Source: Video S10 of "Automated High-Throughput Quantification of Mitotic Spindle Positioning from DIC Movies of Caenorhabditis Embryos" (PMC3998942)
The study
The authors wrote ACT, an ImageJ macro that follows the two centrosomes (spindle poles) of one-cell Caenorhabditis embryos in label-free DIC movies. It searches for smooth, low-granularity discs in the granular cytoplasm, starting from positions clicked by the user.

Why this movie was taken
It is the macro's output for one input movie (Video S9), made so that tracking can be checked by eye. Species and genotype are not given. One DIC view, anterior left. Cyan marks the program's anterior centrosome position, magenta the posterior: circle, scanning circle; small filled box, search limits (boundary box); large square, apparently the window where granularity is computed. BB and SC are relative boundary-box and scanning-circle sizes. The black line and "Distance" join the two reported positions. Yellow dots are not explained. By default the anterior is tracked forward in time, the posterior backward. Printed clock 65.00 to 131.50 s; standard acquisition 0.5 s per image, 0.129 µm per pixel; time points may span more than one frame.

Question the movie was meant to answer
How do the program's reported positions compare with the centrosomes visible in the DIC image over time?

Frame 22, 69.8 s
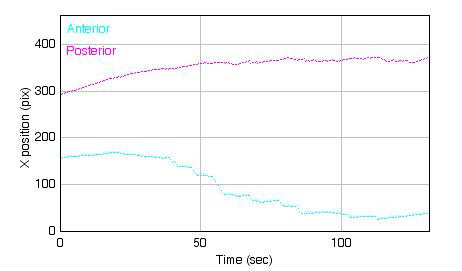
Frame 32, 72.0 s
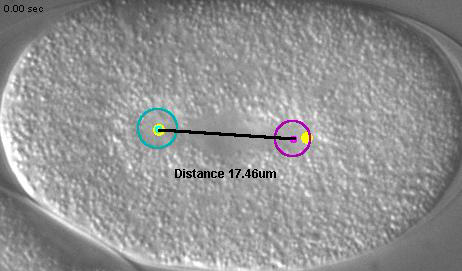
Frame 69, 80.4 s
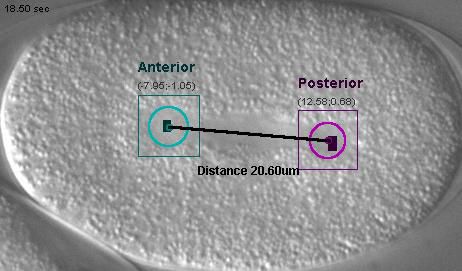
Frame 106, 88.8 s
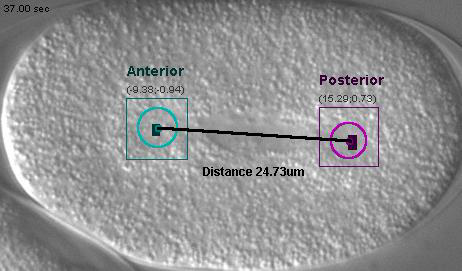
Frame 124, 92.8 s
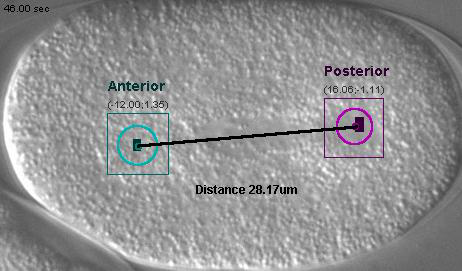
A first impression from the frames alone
The anterior track carries a fixed 0.05 µm-per-step posterior creep from the start, which may create the pole's 'trailing' motion. The notes treat the 0.05 µm creep as a late sign of tracking loss. The printed anterior x values show it throughout. They fit whole-pixel steps (0.129 µm) plus about +0.048 µm per time point: 5.5 to 9.5 s gives +0.39 µm in 8 steps (drift alone), 9.5 to 13.5 s +0.13 (drift minus 2 pixels), 13.5 to 18 s +0.43 (drift alone), 22 to 26.5 s -0.34 (drift minus 6 pixels), 26.5 to 30.5 s -0.64 (drift minus 8 pixels). The same lattice fits after the loss. From 1 to 18.5 s the mark moves 1.31 µm posteriorly, but the creep alone would give about 1.7 µm, so the image search made a net correction of only about 3 pixels. The real anterior aster may therefore have stayed still or moved less, and the apparent reversal near 20 s may be partly the search overcoming the creep. Anterior y fits a similar +0.05 µm step where consecutive frames are available. A rounding offset tied to circle or box size is a guess.

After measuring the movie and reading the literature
Tracker's tiny steps cap, not create, pole motion
In this one embryo the tracking program limits how fast its front marker can move backwards, through a leftover fraction of a pixel from its search box, but the raw movie shows the spindle pole really did move back about 1 µm.

The anterior spindle pole of this embryo really drifts backwards before it turns round. The first reader saw that the program's anterior mark moves in whole pixels plus a fixed 0.05 µm per time point, and suspected that the creep had invented the motion. The lattice is real; the suspicion is not supported. Nothing here replaces a hand-clicked or fluorescent reference, and only this embryo was tested for real motion.

All 73 anterior x steps of frames 33-106 fit the lattice, with zero or negative whole pixels only. Between 1 and 18.5 s, 32 of 35 steps are pure creep. The reader's arithmetic is exact.

The source is the search box. Table S2 starts it half a box height in front of the last position and ends it one pixel behind. A whole-pixel scan from that non-integer edge leaves a fraction at each step. One fitted whole number per movie then accounts for the anterior and posterior-y offsets in 3 of 3 output movies, and for the missing posterior-x offset. The creep is therefore a ceiling on posterior speed: none of 1151 readable anterior steps exceeds it. I inferred the scan without seeing the code, but my emulation on the raw input S9 follows the printed early track to 0.07 µm.

Does the creep make the motion? On five of five still frames the emulated mark stops where a ceiling-free search stops. On the moving frames ceiling-free searches travel backwards too. On fresh noise the lopsided box drifts forwards, not backwards. Independently, texture in the untouched pixels puts the disc at +0.78 µm by 10 s and +1.1 µm by 17 s, against +1.33 µm near 20 s for the mark, while the eggshell region stays within 0.06 µm. The granule kymographs bend the same way. The software straightens and somewhat delays a ramp of about 1 µm that is real.

The return after 20 s is less uniform. Disc texture, kymographs and the program-sized circle show it; smaller circles mostly do not, and the disc-spindle border stays put, as it may when poles separate. Granules are also not the centriole.

The paper prints the box edges but not this consequence. Its hand-tracked curves show the same excursion in both embryos plotted; none of the figures I opened plots this embryo. What is new is a software note: a one-way speed limit in three movies. Whether it scales with embryo size, or touched any published measurement, is untested.

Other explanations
(1) Creep makes the motion, disc still (the finding). For: 32 of 35 steps are pure creep. Against: still-frame, ceiling-free and noise runs, raw texture, kymographs. About 3%.
(2) Image or stage drift. Against: constant offset, still outside window. Below 1%.
(3) Rounding tied to circle size. The box alone accounts for all three movies. About 3%.
(4) Creep accumulates while locked. Against: still frames; in S2 the free minimum is within 0.06 µm of the mark in 8 of 12 windows. The other 4: three early ones at the 1.55 µm search limit, one at 0.22. About 3%.
(5) Cytoplasmic flow carries the granules while the pole stays. The border zone moves +1.7 µm while cortical cytoplasm goes -0.60, so bulk flow alone fits poorly; granules are not the centriole, so it is not excluded. About 5%.
(6) Minima ahead of the mark in capped runs are smooth spindle rather than pole. Not excluded; real lag in S2 and S12 is unknown.

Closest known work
PMC3998942 (opened): nearest. Same program and box edges, and hand-tracked posterior-then-anterior motion of the anterior pole. Left as new: the step-offset formula, the one-way ceiling, and the test that it did not create the motion in S10. PMC12621997 (opened at passages): plots average relative pole positions through anaphase in the one-cell embryo with labelled poles; biological context, no ACT artefact. PMC5707392 (abstract opening only): pixel locking, another grid-related tracking bias, but of centroids rather than a search window. A search for later papers on ACT found none on this (not exhaustive).

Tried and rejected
AGAINST my reading: forward minimum-variance tracking with 12-15 px circles ended at -6.6 to -7.8 µm by 34-37 s, showing no return, and the history-free search with 15 px gave only about -8.0; return is seen with the 19 px circle (-9.1), the history-free 12 px search (about -9.6) and texture. The disc-spindle border stays at about +1.6 to 1.7 µm and does not return, as pole separation would allow. The upper flank ends at -0.56, lower +0.03; the zone ahead moves only +0.35 and then -1.47. Estimates of early lag differ: about 0.2 µm by texture, 0.42 by free minimum. 14% (S10, S2) and 24% (S12) of uncapped frames also have the free minimum over 0.3 µm ahead. Ceiling-free emulations differ from the printed track by up to about 1.2 µm around 16 s.
METHOD: first digit templates misread 4 and 9. Registrations in checks returned nothing, redone in a check. S12 OCR readable in 88% (anterior) and 65% (posterior). Raw S9 was kept every second frame, so the emulation used each frame twice. S4, S6, S8 not opened (five-movie limit).

